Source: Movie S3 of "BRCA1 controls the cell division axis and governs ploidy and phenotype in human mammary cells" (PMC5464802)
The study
The authors examine whether BRCA1 plays a part in how human mammary epithelial cells orient their divisions, using BRCA1 depletion by shRNA, cells with one mutant BRCA1 allele, and small adhesive patterns that isolate single cells from neighbours.

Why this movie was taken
It compares single MCF-10A cells (immortalised, non-tumorigenic human mammary epithelial line) dividing on fibronectin-coated, L-shaped micropatterns, which supply cell-matrix cues without cell-cell contacts. Left panel: parental cell. Right panel: cell with one knock-in BRCA1 185delAG allele (185delAG/+), modelling the carrier state. Images are greyscale, apparently transmitted light, with no fluorescent marker stated; the pattern itself is not visibly marked. The red line in each panel is added by the authors and marks the division axis anticipated from the pattern (along the hypotenuse of the L). Images were taken every 5 min and play at 2 frames per second. Each panel has its own clock, starting at 0 min; the last frame reads 55 min (left) and 70 min (right). The file's 26 frames exceed what 5 min steps would need, so do not calculate time from frame number. No scale bar is given.

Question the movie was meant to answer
How is the division axis of each cell oriented relative to the red line, and does this differ between the two genotypes?

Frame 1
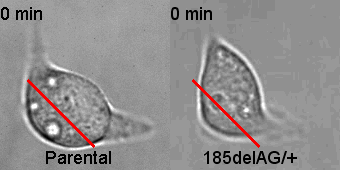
Each of these single mammary epithelial cells grips an L of fibronectin, probably through integrins, and has no neighbours to supply junctional cues. In other micropatterned cells, adhesion along the two arms organises cortical actin, and when the cell rounds for mitosis, retraction fibres keep it tethered to the arm ends. Those tethers bias the cortex, where LGN, NuMA and dynein pull on astral microtubules and turn the spindle, here expected along the hypotenuse marked by the authors' line. BRCA1 is known from other work to act at centrosomes and in spindle assembly, so the experiment asks whether one 185delAG allele disturbs the reading of matrix cues.

Both cells are still undivided and appear to be before or at the start of mitotic rounding. The parental cell has gathered its body into a thick ovoid near the L's corner while keeping tapering extensions along both arms, which suggests that it is drawing in. The 185delAG/+ cell is more angular, with a pointed end on one arm and a thin, faint skirt on the other. Neither shows a recognisable metaphase plate or furrow, so no division axis can yet be read. The parental cell's refractile bodies are probably vacuoles or lipid droplets, not chromosomes.

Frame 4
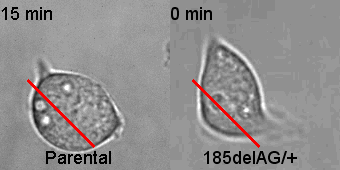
The parental cell is rounding up, most likely for mitosis: it pulls its extensions in from both arms of the L within 15 min. The extension on one arm collapses fastest, from a long taper to a nub by 10 min and a small ragged cap by 15 min, while the other thins to a short spike. In other cells entering mitosis, Cdk1 activity loosens focal adhesions while Ect2 and RhoA drive cortical actomyosin contraction, and osmotic pressure helps to round the body; the same is probably happening here.

The two remnants still mark the arms, so the cell probably retains retraction fibres there, too fine to resolve, as a memory of the L. The refractile bodies shift within the cytoplasm, but no metaphase plate or furrow is discernible, so the division axis remains unset to the eye.

The 185delAG/+ panel is held at 0 min, so its unchanged shape says nothing about slower rounding.

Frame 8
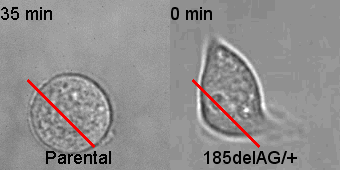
The parental cell has completed its rounding and is now most likely in prometaphase or metaphase, assembling and turning its spindle. It loses the last spike on one arm by 20 min, becomes nearly circular by 25 min, and then holds that shape to 35 min, with no elongation or furrow. A stiff, evenly tensed actomyosin cortex, balanced by internal pressure, probably maintains the sphere and gives the spindle room.

This rounding removes the long axis that could have guided the spindle by current cell shape, so any bias toward the hypotenuse would have to be remembered. Retraction fibres to the arms are one candidate. Another is the cell's earlier elongation, which lay about 15° from the authors' line: in other cells, chromatin-driven patterning of the cortex during rounding can align the spindle with the interphase long axis without a fixed adhesive cue (PMC7521479). Only the ragged remnant on one arm is still visible; fibres to the other are not resolved. The paired refractile bodies drop out of view by 25 min, through movement or a change in focal depth. No chromosome plate is identifiable, so the axis remains unread.

The 185delAG/+ cell is still held at 0 min.

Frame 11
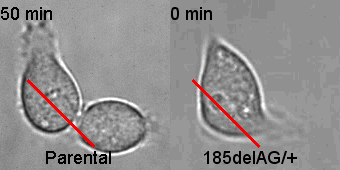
The parental cell passes through anaphase and cytokinesis, splitting along an axis close to the one predicted from its matrix contacts. By 40 min the sphere has lengthened and is pinched on both flanks, with the furrow set for a division axis about 10° from the authors' line. Spindle signals probably focus RhoA and an actomyosin ring at the midzone; by 45 min only a narrow bridge with a dark spot, probably the midbody, joins the daughters. The sphere had no long axis, so a remembered cue is likely, either the arms or the cell's earlier elongation near the same line; these cannot be separated here, and the spindle itself is not seen.

At 45 min the daughters' centres lie about 20° off the line, and slightly less by 50 min, but they are already changing shape, so the early furrow is the better readout. At 45 min one daughter's outline is about a quarter larger, which could reflect earlier spreading or unequal volume; the paired refractile bodies are back in view inside it, so it probably inherited these vacuoles or droplets. By 50 min each daughter respreads toward a different arm, one far along it and the other with a short ragged edge, probably by rebuilding adhesions along surviving retraction fibres. They still touch, so abscission cannot be judged. The 185delAG/+ panel remains held.

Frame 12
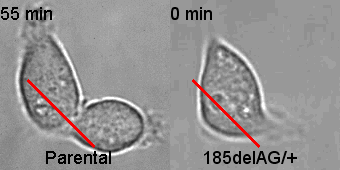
The parental daughters are leaving mitosis and readhering, each spreading along its own arm of the L. The daughter that was further along lengthens again, and its rounded end near the corner flattens, losing its crisp, refractile edge. Its sister stays mostly ovoid but pushes a wider ragged fringe outward along the other arm. Falling Cdk1 activity probably lets the stiff cortex relax and integrin adhesions rebuild, with Rac- and Arp2/3-driven protrusion doing the spreading. The sisters clearly differ in pace; whether they also differ in volume cannot be told from spreading outlines.

Where they meet, the cleft narrows on the corner side and the outlines merge, probably as thin lamella spreads there. The daughters may be starting a cell-cell contact, but neither that nor abscission can be confirmed. The paired refractile bodies remain in the daughter that showed them at 45 min, which fits vacuoles or droplets carried through division.

The parental sequence ends here with one daughter per arm, while the 185delAG/+ cell is still held at 0 min, so no comparison is possible yet.

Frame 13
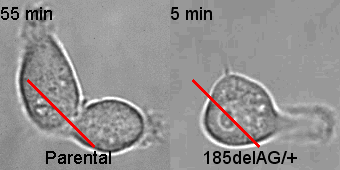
The 185delAG/+ cell now starts to round up, most likely entering mitosis, but it lets go of its two arms unequally. Within 5 min it withdraws the pointed end from one arm, leaving only a fine spike that is probably a retraction fibre or fibre bundle, and the body becomes shorter and rounder. Cortical actomyosin contraction with loosening of integrin adhesions would explain this, as in the parental cell.

On the other arm the cell keeps a broad, thin sheet with a ragged, thickened far edge. The sheet is clearer and reaches farther than the faint skirt at 0 min, so the cell either pushed it out or thickened a lamella that was already there. Such uneven attachment could bias cortical cues toward one arm, but the parental cell also retracted unevenly, so this is not yet a genotype difference.

The small ringed body is probably a vacuole. No plate or furrow is visible. The parental panel is held at 55 min.

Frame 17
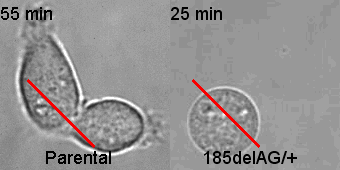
The 185delAG/+ cell finishes rounding and is now most likely in prometaphase or metaphase. By 10 min it loses the fine spike on one arm, and the broad sheet on the other collapses to a tapered tip with a small ragged remnant. Only a slight bulge is left there at 15 min, and by 20 to 25 min the cell is circular, probably under even cortical tension. Its last elongated shape, at 10 min, lay along the longer-held arm rather than the hypotenuse, so any remaining attachment there could bias the spindle toward that arm.

Unlike the parental cell, this one shows no remnant on either arm once round. That could mean fewer tethers, but fine fibres may be lost in this panel's flattened background. The ringed body fades by 15 min; it could be a vacuole leaving focus or a nucleolus disassembling. No plate or furrow is recognisable, so the axis remains unread. The parental panel is still held.

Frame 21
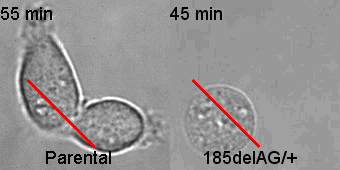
The 185delAG/+ cell stays round and undivided, most likely still in prometaphase or metaphase with anaphase not yet triggered. It has been circular for about 25 min, from 20 to 45 min, whereas the parental cell kept its sphere for only 10 to 15 min before furrowing. A spindle assembly checkpoint that is still unsatisfied, because some kinetochores lack proper attachment, could explain the wait. That would fit BRCA1's known role in spindle assembly, but one cell per genotype cannot separate this from ordinary variation.

The refractile granules, probably vesicles or droplets, jostle without turning together, so the cell body is not visibly rotating; the spindle could still be turning unseen. From 40 min the rim fades on one flank, probably through a focus change or slight tilting of a loosely held cell, not the start of a furrow. No chromosome plate or elongation is recognisable, so the division axis remains unread. The parental panel is still held.

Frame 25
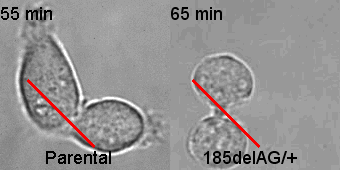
The 185delAG/+ cell passes through anaphase and cytokinesis, dividing well off the axis predicted from its matrix contacts. It stays round to 55 min, about 35 min in all, so mitotic delay remains possible. By 60 min it lengthens with flattened flanks, probably as anaphase spindle elongation pushes the poles apart, and by 65 min the furrow has narrowed to a short bridge between two similar-sized, still rounded daughters.

The elongation and the daughters share an axis roughly 45° from the authors' line and nearly parallel to one arm of the L. The misorientation was therefore present by early division, not created by daughters drifting during respreading. The spindle probably followed one arm's cue, or had lost its cortical guidance through too few tethers or poor astral-microtubule capture; an unseen spindle cannot distinguish these. The contrast with the parental cell fits a BRCA1 role in reading matrix cues, but rests on one division per genotype.

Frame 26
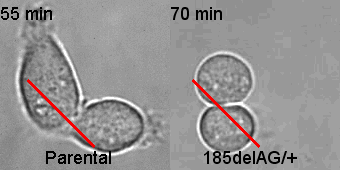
The 185delAG/+ daughters finish furrowing and settle against each other, still on a misoriented axis. The short bridge seen at 65 min is no longer visible, and the cells have drawn closer until their facing sides flatten. Relaxation of the anaphase elongation, tension in the bridge or new cadherin contact could each bring them together. Abscission usually comes much later in other epithelial cells, so a midbody probably persists, hidden between them.

The pair's axis turns by only about 7° and remains roughly 45° from the authors' line, so the daughters do not correct it before the sequence ends.

Both daughters stay round and crisp-edged. The only hint of spreading is a faint, patchy shadow beside one daughter, over the arm that the mother held longer; it could be a first thin lamella or passing debris. The parental daughters were already clearly respreading 5 min after their narrow bridge, so weaker arm tethers or slower mitotic exit are possible here, but the sequence ends too soon to establish a delay. The comparison supports altered orientation in the carrier-type cell, but remains one division per genotype.

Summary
Each single mammary epithelial cell grips an L of fibronectin, probably through integrins. In other micropatterned cells, retraction fibres preserve the adhesion layout through rounding and bias cortical LGN, NuMA and dynein, which pull on astral microtubules to turn the spindle (PMC4910015). The parental cell withdraws from both arms between 0 and 20 min and is round from 25 to 35 min, with one ragged remnant still visible. It furrows at 40 min and is joined only by a narrow bridge at 45 min. By 50 to 55 min its daughters respread, one along each arm, probably as cortical tension falls and adhesions rebuild. The 185delAG/+ cell also withdraws unevenly, holding one arm longer, and is round by 20 min without a visible remnant. It stays round to 55 min, elongates at 60 min and shows a short bridge at 65 min. At 70 min its daughters are pressed together and still round. Spindles and chromosomes are never identifiable, so mitotic stages are inferred from shape.

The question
The parental cell divides close to the red line: its furrow at 40 min sets an axis about 10° off. The daughters' centres lie about 20° off at 45 min and 10° off at 55 min, but they are respreading by then. The 185delAG/+ cell divides about 50° from the line at 60 to 65 min, nearly parallel to one arm, and is still roughly 45° off at 70 min. The two cells therefore clearly differ. Whether the genotypes differ is only partly answered here, because there is one division of each. Later work with many divisions reports that 185delAG/+ and most other pathogenic BRCA1 alleles tested in MCF-10A disturb the division axis on L patterns (PMC9033786), so this cell is in line with a population effect. The movie itself does not establish cause or mechanism.

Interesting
First, the 185delAG/+ cell divides along the arm it released first, within about 20° of its body's long axis at 0 min and nearly perpendicular to the arm it held longer. This argues against the last-held arm steering the spindle. It might reflect memory of the earlier shape, which can guide spindles without a fixed adhesive cue (PMC7521479), or chance; confidence is low. The parental cell was elongated near its line before rounding, so shape and adhesion memory are not separated there either. Labelled tubulin and NuMA across many divisions would test this.

Second, this cell stays round for about 35 min, against 10 to 15 min in the parental cell. In the study's tubulin movie, two BRCA1-depleted cells are also round in more 10 min frames (three and four) than the control cell (two). The difference is clear but its cause is uncertain: slow spindle assembly, checkpoint delay or ordinary variation. Primary BRCA1 mutant/+ cells showed no abnormal spindle formation (PMC4243249), which argues against a gross assembly defect. Time metaphase with H2B and tubulin reporters, with and without Mps1 inhibition.

Third, its daughters have not clearly spread 5 min after the bridge stage, whereas parental daughters had begun, and no tether remnant showed during rounding. In MCF-10A cells expressing oncogenic Ras, severed retraction fibres accompany misoriented division and altered respreading (PMC7614879), so weaker tethers could link the two signs here. Fine fibres may be lost in the background, and a faint shadow over one arm at 70 min may be early spreading; confidence is low. Image membrane and active β1 integrin for longer, and cut retraction fibres by laser in parental cells.

